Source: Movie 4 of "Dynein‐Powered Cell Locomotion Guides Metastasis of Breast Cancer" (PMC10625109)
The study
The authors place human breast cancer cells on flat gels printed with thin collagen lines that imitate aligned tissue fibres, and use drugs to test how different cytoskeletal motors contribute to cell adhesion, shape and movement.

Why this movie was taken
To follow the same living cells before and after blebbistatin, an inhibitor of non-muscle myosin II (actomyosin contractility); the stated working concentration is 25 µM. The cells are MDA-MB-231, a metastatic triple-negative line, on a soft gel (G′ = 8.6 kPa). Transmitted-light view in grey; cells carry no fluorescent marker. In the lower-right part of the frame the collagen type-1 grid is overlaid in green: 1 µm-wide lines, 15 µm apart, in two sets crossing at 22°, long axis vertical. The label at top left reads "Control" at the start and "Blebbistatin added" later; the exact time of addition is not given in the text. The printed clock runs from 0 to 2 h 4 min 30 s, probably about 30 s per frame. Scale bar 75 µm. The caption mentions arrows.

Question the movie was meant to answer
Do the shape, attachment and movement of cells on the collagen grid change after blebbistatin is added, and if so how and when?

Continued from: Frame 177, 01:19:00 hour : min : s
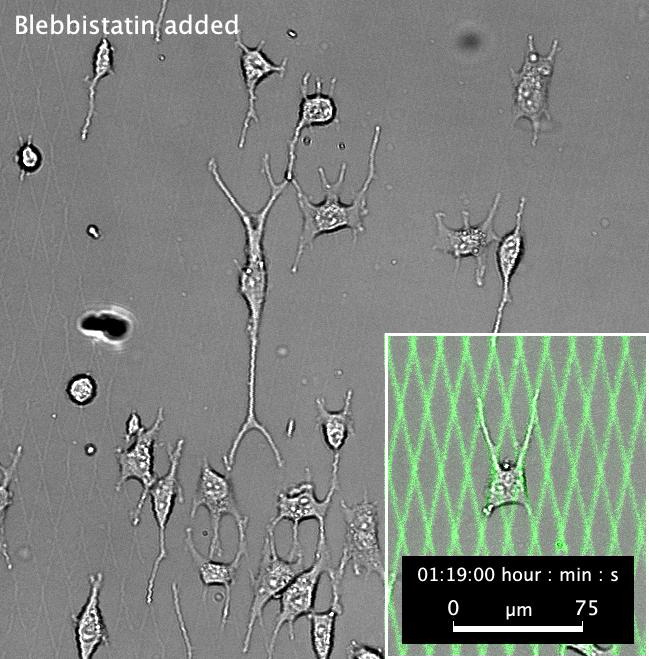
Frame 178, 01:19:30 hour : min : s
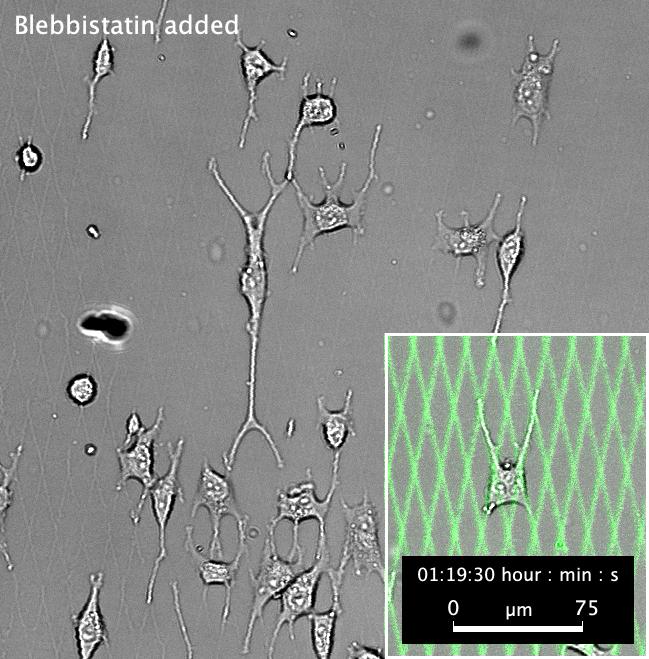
The cells hold their branched shapes over these 30 seconds, with no clear change in length, attachment or body position. The informative part is the overlay cell's lower-left corner, where the long leg had just been coming in at roughly 4 µm per minute, already slower than its peak of about 7. At that rate it would have lost another 2 µm, but the corner shifts by only about 1 µm, close to frame-to-frame flicker, so the withdrawal is probably dying away at the cell body.

A small refractile, beaded knob stays there, probably membrane and cytoplasm gathered from the collapsed leg. Both upper arms and the thin lower-right leg stay on their collagen lines, and the inward-curved rear edge between the lower corners persists. The remaining adhesions therefore still hold the cell after it lost its longest rear anchor. A burst that dies away as slack is used up fits elastic recoil, although a motor reaching the end of its track would look the same.

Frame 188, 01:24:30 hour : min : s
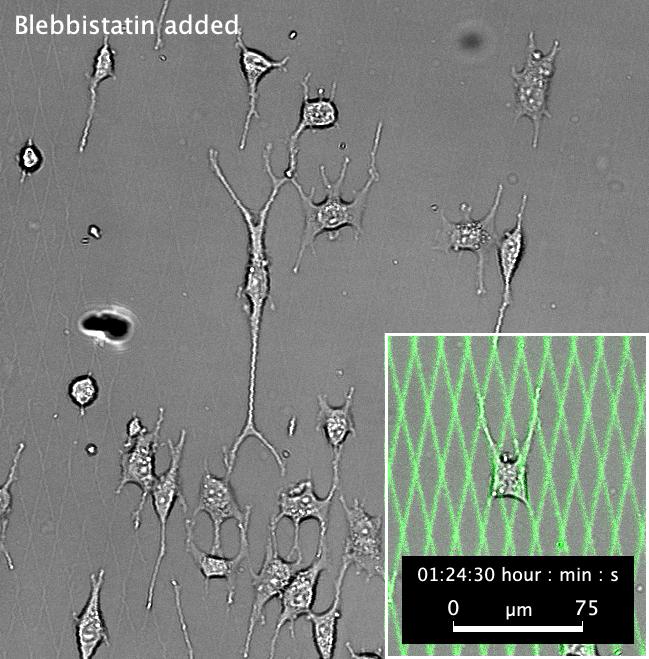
The cells keep remodelling arm by arm, and the overlay cell keeps moving forward after its rear anchor failed. Over five minutes its lower-left corner draws in by about a further 8 µm, and the body, including the dark vesicle-like structure at its front, shifts about 3 to 4 µm up between the two upper arms. Both arms stay anchored on collagen, the left gaining only a few micrometres, and the lower-right leg still holds. The body's pace, about 0.6 µm per minute, is much slower than the leg's collapse was, so it is not simply jerked forward. Tension stored in the anchored arms and spreading between them could pull it; residual myosin II is not excluded.

The central spindle lengthens from about 180 to 187 µm, with both ends advancing, and grows short side spikes beside its body, suggesting that protrusion is not confined to the tips. The cell beneath the label extends its lower process by about 8 µm with its body trailing about 3 µm, whereas a small cell in the lower group withdraws a leg by roughly 10 µm.

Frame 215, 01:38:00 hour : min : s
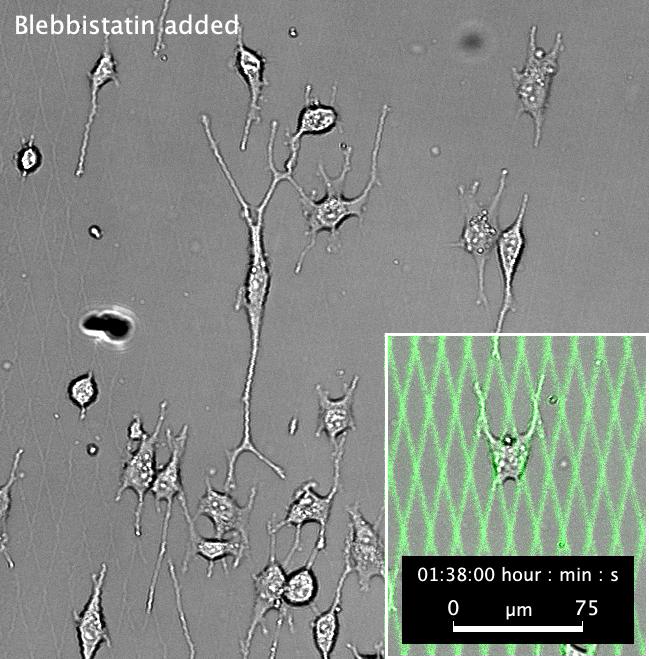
The cells now show adhesion loss at one site and continued growth at another. The overlay cell loses its last long lower leg between 1 h 27 min and 1 h 29 min, and its body advances about 11 µm along the collagen over the whole interval, becoming wedge-shaped in its upper fork. Its pace rises from about 0.6 to 0.7 µm per minute before the loss to 0.8 to 1 after it. This modest rise suggests the rear leg was a partial brake; tension in the front arms and spreading between them probably carry the body, although residual myosin II is not excluded.

The central spindle's upper-left arm gains about 20 µm (1.5 µm per minute), bringing the cell to roughly 210 µm. The cell right of the label, in contrast, loses its side arm.

Several lower-group bodies also travel. The two that were converging now nearly touch, and a cell to their left moves some 13 µm up against its neighbour while its long rear leg stays attached, so translocation does not always need rear release.

Another spread cell there rounds up from about 1 h 31 min, becoming a bright, dark-rimmed sphere still tethered by thin fibres. This may be mitotic entry, or simple detachment or injury; no chromosomes are visible. If it is mitosis, blebbistatin should impair cytokinesis.

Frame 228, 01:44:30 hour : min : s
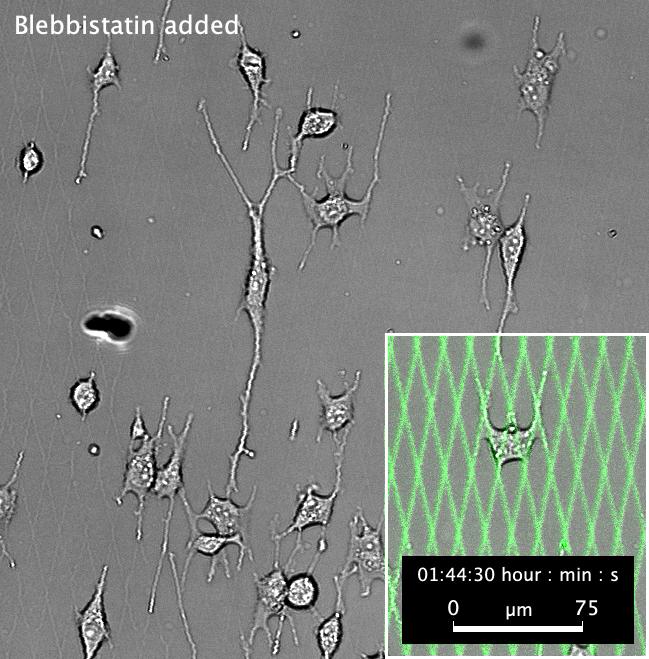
The cells show that an arm can collapse within a few minutes even with myosin II inhibited. The central spindle loses its lower-right foot from 1 h 41 min: it shortens from about 24 to 12 µm by 1 h 43 min, its tip moving at up to about 9 µm per minute, then slows to a 7 µm stub ending in a small knob. The foot buckles as it comes in, and the shaft above, already gently bent, becomes slightly more rippled, while the left foot holds. Adhesion failure with viscous, elastic recoil would give this slowing course; dynein or residual myosin II remains possible, since a free elastic snap would probably be faster. Meanwhile both upper arms gain about 7 to 8 µm, so growth at the other end does not depend on that anchor.

The overlay cell keeps moving steadily into its fork, its rear advancing about 10 µm and its front about 6 µm. It becomes short and wide, with side spikes along crossing lines and an inward-curved rear, which fits pull from two anchored arms.

The two converging lower-group cells now press body against body, the lower one flattening into a wedge, and their mutual approach slows. The rounded lower-group cell stays tethered and undivided, leaving mitosis unresolved.

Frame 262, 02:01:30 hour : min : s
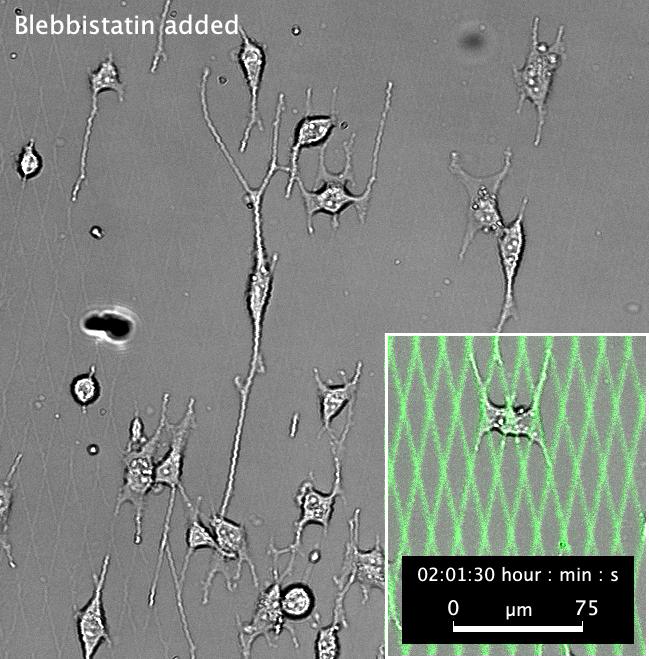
The central spindle recovers fully from its lost foot: it lengthens from about 227 to 259 µm, and its surviving left foot swings into line with the shaft, turning the former branch point into one straight cable by about 1 h 50 min. A branch point straightens this way when the remaining arm is under tension. Its upper-left arm gains roughly 18 µm and its lower foot about 15 µm, each near 1 µm per minute, while the body moves only a few micrometres. Opposed tip growth has probably taken up the slack, though residual myosin II is not excluded.

The overlay cell's rear advances about 11 µm into its fork by 1 h 53 min. The body then slows, from about 0.8 to 0.2 to 0.5 µm per minute until 1 h 59 min 30 s, but does not stop, gaining nearly 5 µm more by the end of the interval. Legs from both rear corners, growing along collagen lines since before 1 h 53 min, may be braking it; the timing suggests this but does not prove it.

The broader cell above loses its long right trailing leg, about 25 µm, between 1 h 56 min and 1 h 58 min 30 s (roughly 10 µm per minute), but a left rear leg still holds it.

The rounded lower-group cell remains undivided. From about 1 h 52 min to 1 h 55 min a straight band crosses it, as a metaphase plate seen edge-on might; without a DNA marker, mitosis is likelier but unproven.

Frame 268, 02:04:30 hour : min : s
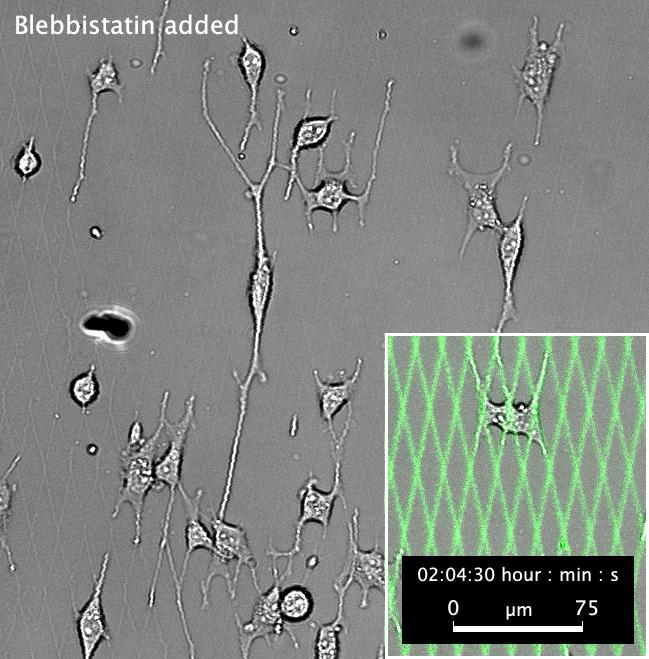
The cells end the movie still attached, branched and remodelling after two hours in the drug. The central spindle's upper-left arm gains another 5 µm (nearly 2 µm per minute), bringing the cell to about 265 µm. Its fork shifts a few micrometres the same way while the lower foot holds.

The overlay cell's new lower-right leg draws back gradually by about 6 µm, and its body advances about 2 µm, roughly 0.7 µm per minute. That is its usual pace and no burst follows, but three minutes are too few to tell whether this leg was a brake; the left leg and short rear spikes still hold. This slow withdrawal looks less like elastic recoil and more like adhesion or actin turnover, dynein or residual myosin II.

The rounded lower-group cell remains undivided, so mitosis is unresolved. Overall, inhibiting contractility probably favours independent arm growth along collagen with slow body movement, intermittent in some cells and steady in others, although the brief baseline and absent vehicle control in this movie limit that conclusion.

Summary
MDA-MB-231 cells grip the gel mainly along printed collagen. In such cells, actin assembly extends protrusions, while myosin II normally tensions the cortex and retracts adhesions. During the roughly four-minute baseline, most attached cells were elongated, and some drew back tips by about 8 µm. Blebbistatin was added between 3 min 30 s and 4 min. Many cells then shortened: the central spindle fell from about 88 to 38 µm by 8 min 30 s. From about 13 min, cells sent separate thin arms along collagen, at first along strands left by the collapse, some forking where lines probably cross. The spindle passed its original length by 30 min and reached about 265 µm at the end, while its body moved little. Arms also retracted, slowly or at up to about 10 µm per minute. From about 30 min, some bodies crept after their arms, some as rear legs released, others steadily: a small lower-group cell covered about 47 µm between 38 min 30 s and 1 h 38 min (0.8 µm per minute). On similar grids such arms need Arp2/3-driven actin [PMC6244288]; microtubules perhaps support the shafts.

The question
The movie answers this partly. Shape clearly changes after addition: compare 0 min with 17 min 30 s (branched arms), 39 min and 2 h 4 min 30 s (very long arms). Attachment becomes confined to arm tips and legs on collagen for many cells; most stay attached, although individual adhesions fail and one cell rounds up from about 1 h 31 min. Movement becomes slow and arm-led, intermittent in some cells and steady in others, but four baseline minutes are too short to say whether it is slower than normal. In the paper's Movies 1 and 9, untreated or DMSO cells on the same soft gel stay mainly spindles or polygons for hours, which supports a drug effect on shape. No movie examined shows vehicle being added acutely, or washout, so the early collapse remains unassigned. Blebbistatin also precipitates above about 10 µM and becomes toxic under blue light [PMC4886532], so the effective dose may drift.

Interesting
1. Cells shortened transiently before branching (5 to 8 min 30 s). Adhesions may release before tension is lost, or addition may shock the cells. The event is clear, the cause uncertain. Test with vehicle, inactive blebbistatin enantiomer and gentle perfusion, with traction force microscopy.

2. The spindle's lower-right foot shortened from about 24 to 7 µm between 1 h 41 min and 1 h 44 min 30 s, and the surviving foot swung into line with the shaft by about 1 h 50 min. Arms may carry tension and restore it by opposed growth without full contractility. I am moderately confident; dynein or residual myosin II could contribute. In the paper's Movies 5 and 6, dynarrestin or nocodazole makes blebbistatin-induced arms fail, so those drugs would remove the arms as well as the motor. Test by laser-cutting arms, with a measure of myosin light-chain activity.

3. The overlay cell's body stood still from 54 min 30 s to about 1 h 11 min 30 s, moved at about 0.6 µm per minute as its left rear leg failed, and at 0.8 to 1 after its right leg went. It slowed from 1 h 53 min to 1 h 59 min 30 s with new rear legs in place. Rear adhesion may therefore limit arm-led movement. Confidence is low to moderate: this is one cell, and others moved while trailing attached legs. Test by cutting single rear legs while imaging paxillin and traction.

